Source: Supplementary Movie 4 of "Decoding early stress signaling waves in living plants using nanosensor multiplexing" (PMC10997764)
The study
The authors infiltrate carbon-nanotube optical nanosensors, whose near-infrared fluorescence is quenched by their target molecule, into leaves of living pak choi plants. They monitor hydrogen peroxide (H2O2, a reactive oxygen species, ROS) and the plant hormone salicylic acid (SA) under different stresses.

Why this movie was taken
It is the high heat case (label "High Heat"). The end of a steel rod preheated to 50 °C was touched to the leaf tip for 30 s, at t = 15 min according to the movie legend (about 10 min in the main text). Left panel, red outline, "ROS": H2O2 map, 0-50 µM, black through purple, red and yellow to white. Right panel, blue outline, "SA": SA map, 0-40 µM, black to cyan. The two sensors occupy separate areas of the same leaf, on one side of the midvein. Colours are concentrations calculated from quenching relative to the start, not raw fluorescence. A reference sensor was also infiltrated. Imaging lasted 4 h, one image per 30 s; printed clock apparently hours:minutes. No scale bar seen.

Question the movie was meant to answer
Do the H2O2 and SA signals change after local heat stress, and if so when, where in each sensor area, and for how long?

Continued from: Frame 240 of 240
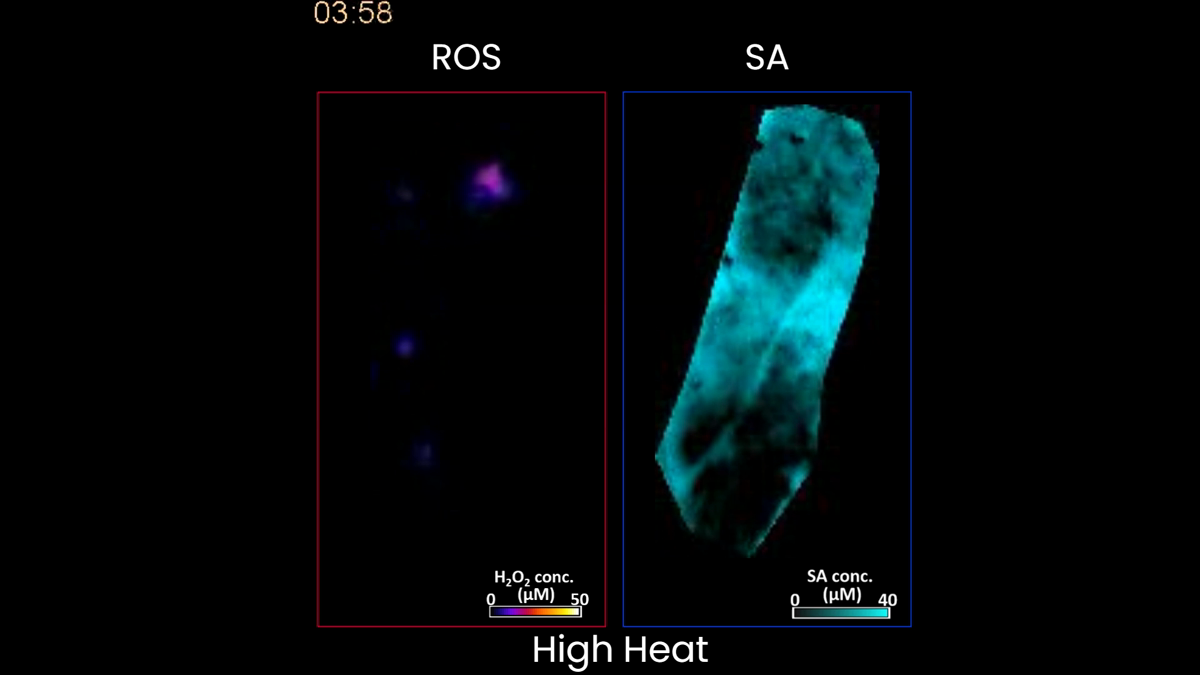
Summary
Leaf cells make H2O2 through RBOH oxidases, chloroplasts and peroxisomes, and remove it with catalase and peroxidases. They make SA from chorismate and lower free SA mainly by conjugation. Here H2O2 appeared in faint spots at about 00:10 and climbed sharply between 00:17 and 00:19. The central tissue stayed near 50 µM until about 00:55, then fell steeply by 01:13, while the upper tissue peaked near 00:34, dipped and recovered. After an abrupt optical step at 01:23, H2O2 rose again until about 01:43, then declined. Most was gone by 03:13, leaving a few small residues. Scavenging probably overtook production at different times in different places.

SA began a sustained rise at about 00:20 and reached about 24 µM at its strongest by 01:13. It paused until about 01:50, climbed to about 35 µM by 02:22, fell to 28 µM by 02:28, and ended near 39 µM. The long trend fits slower synthesis or release from stored conjugates. One-minute surges at 00:16 and 01:43, and steps at 02:23, 03:43 and 03:53, more likely reflect the sensor reading than the hormone.

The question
The movie answers partly. Both signals change. H2O2 rises first (frames 17-26), in separate upper, central and lower patches, peaks within the first hour (frame 52), partly recovers and rises again (frames 74-105), then mostly clears by about three hours (frames 154-214). SA follows from 00:20 (frame 26), is strongest in a middle band and lasts to the end (frame 240), so its duration is only a minimum. Heat as the cause is unproven. The stated contact times disagree (10 or 15 min), and faint H2O2 at 00:10 and SA at 00:04 are early. Similar faint signals precede 15 min in the wounded and high-light leaves, so they are not specific to heat. The sharp jump by 00:19 suits contact at 15 min: in the infected leaf, stressed at the same mark, H2O2 also first appears by 00:19. No unstressed leaf is shown. The wounded leaf's SA averages below 1 µM for the first 90 minutes, against about 5 µM here, so drift alone does not raise SA this way in every leaf, though this is one leaf with its own sensor loading. Possible leaf movement and sensor steps limit exact times and concentrations.

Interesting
1. H2O2 rose a second time from 01:23 to 01:43, strongest at the foot of the central patch. This could be a delayed RBOH or chloroplast burst. Confidence is low to moderate, because an optical step preceded it. Test: replicate heated and unheated leaves, an RBOH inhibitor, and a co-located reference sensor.

2. One spot opposite the upper tissue, about 6 µM at 01:44, reached about 15 µM and persisted while its neighbours cleared. It could be damaged cells or an infiltration wound. Confidence that it persists is high; that it is H2O2 production, low. Test: stain for H2O2 and cell death, and map infiltration sites.

3. SA forms thin oblique lines, one beside the middle band from frame 26 onward and others between dark zones at the lower end late on (frames 224 and 240). Early SA in the high-light leaf also lies along thin lines. They may follow veins, suggesting SA synthesis or transport there. Confidence is low, as sensor may simply collect along veins. Test: overlay vein and raw sensor images, then measure SA in dissected tissue by mass spectrometry.

